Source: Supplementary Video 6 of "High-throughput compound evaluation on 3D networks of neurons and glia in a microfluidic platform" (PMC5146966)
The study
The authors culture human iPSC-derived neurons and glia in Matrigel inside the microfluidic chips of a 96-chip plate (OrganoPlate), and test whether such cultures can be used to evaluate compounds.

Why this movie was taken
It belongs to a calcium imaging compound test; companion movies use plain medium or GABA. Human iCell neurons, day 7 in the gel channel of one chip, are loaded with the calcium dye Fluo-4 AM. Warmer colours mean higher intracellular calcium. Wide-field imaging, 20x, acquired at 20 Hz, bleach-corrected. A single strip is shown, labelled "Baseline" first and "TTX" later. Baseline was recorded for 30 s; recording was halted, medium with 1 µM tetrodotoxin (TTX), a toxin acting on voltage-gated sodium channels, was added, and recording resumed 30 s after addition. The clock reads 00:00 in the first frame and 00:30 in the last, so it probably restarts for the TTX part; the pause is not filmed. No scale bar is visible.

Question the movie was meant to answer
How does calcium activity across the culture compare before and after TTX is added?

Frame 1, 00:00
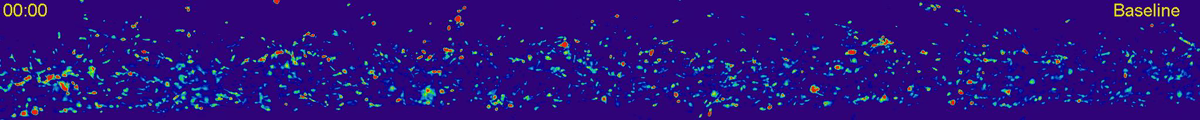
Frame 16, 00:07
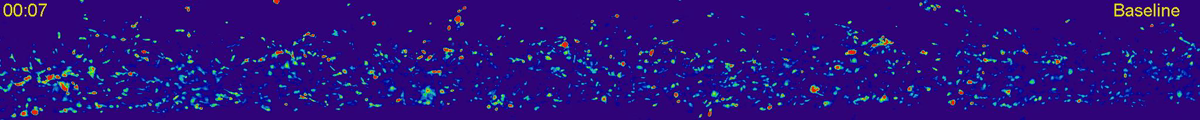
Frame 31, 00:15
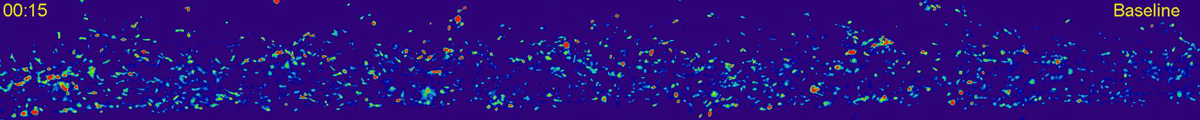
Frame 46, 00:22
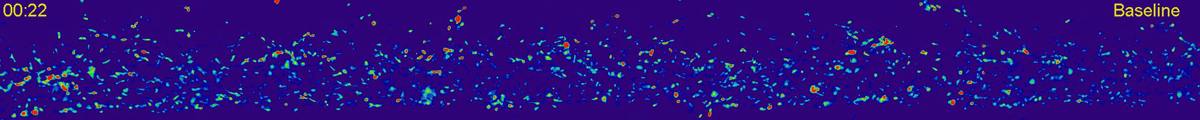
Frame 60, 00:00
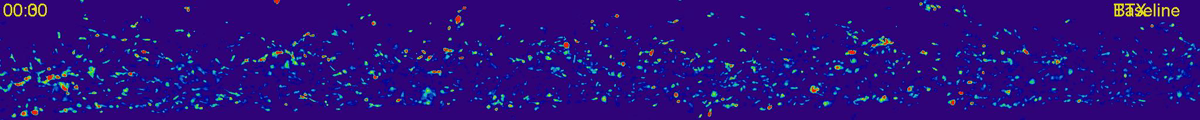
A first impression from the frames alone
Calcium pulses recur at a similar pace before and after TTX, but the amplitude collapses. Seen: at baseline this cell is high at 00:00 and rises again near 00:12, 00:18, 00:23 and 00:27. Under TTX a faint soma-sized signal at the same site, allowing for the sample shift, is on at the start, off by 00:07, on at 00:08-00:12, 00:15-00:17, 00:22-00:24 and 00:26-00:28. Gaps of several seconds recur in both parts while the size drops several-fold. The notes report the pulsing but not that the pace is roughly kept. Known: calcium-channel or store oscillations can run without sodium spikes. Inference: a slow sodium-channel-independent oscillator may set the rhythm, with sodium spikes enlarging the calcium entry it triggers. Few events and display subtraction limit confidence.

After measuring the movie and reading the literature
One neuron keeps weak calcium pulses in TTX
In one human neuron, calcium pulses seen before sodium channels were blocked were still visible about a minute later at roughly a third of the size, but with five irregular events per part this cannot show that the same clock sets the rhythm in both.

First, what could not be tested: why this neuron's calcium pulses survive tetrodotoxin (TTX). The movie has no second blocker, no voltage record and under a minute in the drug. The one pace test available, on four cells, failed (r=0.69, p=0.17).

TTX stops sodium-channel spikes, so calcium pulses that remain in a neuron's body come from another source or from incomplete block. The first reader saw one cell whose pulses survived, smaller, at a similar pace.

The pulses are there. The cell was located from the reader's timings and followed across a 1-3 pixel sample shift. At baseline it is high at the start and pulses near 12, 18-22, 23-26 and 27-30 s. In TTX a dim, soma-sized spot switches on and off at the times given, in one place each time, without jitter. Its size is about a third of baseline on an uncalibrated scale. The signal is weak: it failed the first noise threshold and, detrended, correlates 0.36 with field brightness. The field-wide darkening is probably exaggerated by background subtraction with a moved sample.

The pace claim is weaker. Mean gaps are 7.0 and 6.5 s, but single gaps run from 3.5 to 11 s, with five peaks per part. Of four comparable cells all shrink, two keep their mean gap within 10% and two slow. The paper's own plotted TTX cell also slows, from about 2-3 s to about 7-9 s between rises. In plain medium 21 cells kept pace (r=0.60, p=0.003) and size (ratio 1.1); in GABA four cells shrank too (ratio 0.66), so shrinkage with similar pace may not be specific to TTX.

Best reading: weak calcium pulses persisted in this one cell shortly after TTX. Calcium channels, store release and incomplete block are all untested. That spikes amplify a slower clock is an inference.

The source paper says TTX inhibited firing; its Figure 5d shows residual slow fluctuations, undiscussed in the passages read. Persistence is thus partly plotted, kept pace is not. The nearest opened precedent is striatal neurons, where TTX left the rate of slow calcium transients unchanged and made them smaller (PMC3893197). Human 3D spheroids were silent in TTX at whole-well level (PMC7581002). What is new is at most one human cell on a faster time scale.

Raw 20 Hz traces over minutes in TTX, then with calcium-channel or store blockers, would decide it.

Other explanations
1. A sodium-channel-independent oscillator sets the pace and spikes enlarge each pulse (the reader's reading): about 10%. For: mean gap 7.0 and 6.5 s in the focal cell, which is among the faster sites in both parts (rank 0.19 at baseline, 0.07 in TTX). Against: irregular gaps; 2 of 4 comparable cells slow; pair test p=0.17; the paper's plotted TTX cell goes from about 2-3 s to about 7-9 s spacing (read by eye). In the medium control, 23% of randomly paired cells already agree within 10%.
2. Incomplete sodium-channel block 30-60 s after addition, leaving fewer or weaker bursts: about 15%. For: short exposure; compound must diffuse into the gel (inference). Against, weakly: pulse size does not decline over the 30 s; a steady partial block would look the same.
3. A neighbouring or overlapping cell at a different depth: about 8%. For: wide-field 3D gel with a sample shift; broader TTX footprint (18 against 10 px above half maximum). Against: alignment fits other active sites.
4. Display, codec or focus artefact: about 7%. For: the signal is only the purple-to-blue step with blocky chroma; detrended correlation with the field is 0.36 and with single sites up to 0.58; step-like flicker at some other sites (38, 580) looks like codec switching. Against: repeats confined to one soma, no jitter, median correlation with other sites -0.06.

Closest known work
Nearest: PMC3893197 (opened): mouse striatal slices; slow calcium transients in putative neurons persist in 1 µM TTX at an unchanged rate (123±16% of control, n=69, p=0.14) while amplitude, duration and rise slope shift to smaller values; attributed mainly to IP3-receptor store release. Same: rate kept, size reduced in TTX. Differs: slice, events of 14-18 s median duration, a far smaller amplitude fall (1.39 to 1.25), many cells. Left as new here: only that one human iPSC-derived cell in 3D gel may do the same on a several-second scale.
PMC11363105 (opened): enteric neurons; activity TTX-resistant at E11.5, abolished at E18.5; at E18.5 it needs L-type channels and is reduced by 2-APB. Differs: mouse gut, no pace-amplitude comparison.
PMC8395001 (opened): iCell GABA neurons; 0.1 µM TTX cuts MEA spikes from 163 to 40 and blocks action potentials. Differs: electrical, day 28.
PMC7581002 (opened): 3D human iPSC cortical spheroids; 1 µM TTX completely blocks whole-well calcium oscillations. Opposite at population level.
PMC3342170 (opened): human NT2 neurons; evoked network calcium is TTX-sensitive; NT2 astrocytes oscillate spontaneously.
PMC13099384, PMC12745381, PMC4379917, PMC5671755: opened for TTX, no matches.

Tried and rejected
- First detector (linear detrending) let the early baseline decay dominate and missed most focal baseline pulses; its counts were discarded.
- Second detector at the first threshold missed the focal TTX site (noise ratio 4.1, cut 5) and left no usable TTX pace pairs; the threshold was lowered for TTX. This choice favours finding dim pulses, and the medium and GABA counts were not repeated at the lower cut.
- Focus jitter was rejected. Field-wide brightness change is unlikely as the sole cause but not fully excluded (detrended r=0.36).
- Absolute level before against after TTX was not used. Of baseline-bright pixels, 79% never fall near zero within baseline, and 92% of those do in TTX. The reverse also holds: 81% of TTX-bright pixels stay up in TTX, and 93% of those are near zero at baseline. The reverse cannot come from a drug-induced fall, and both are near absent in the medium and GABA movies, so a joint minimum subtraction plus the sample shift probably exaggerates the drop. Pulse excursions are less affected, because subtracting a constant does not change them, though the nonlinear colour map can.

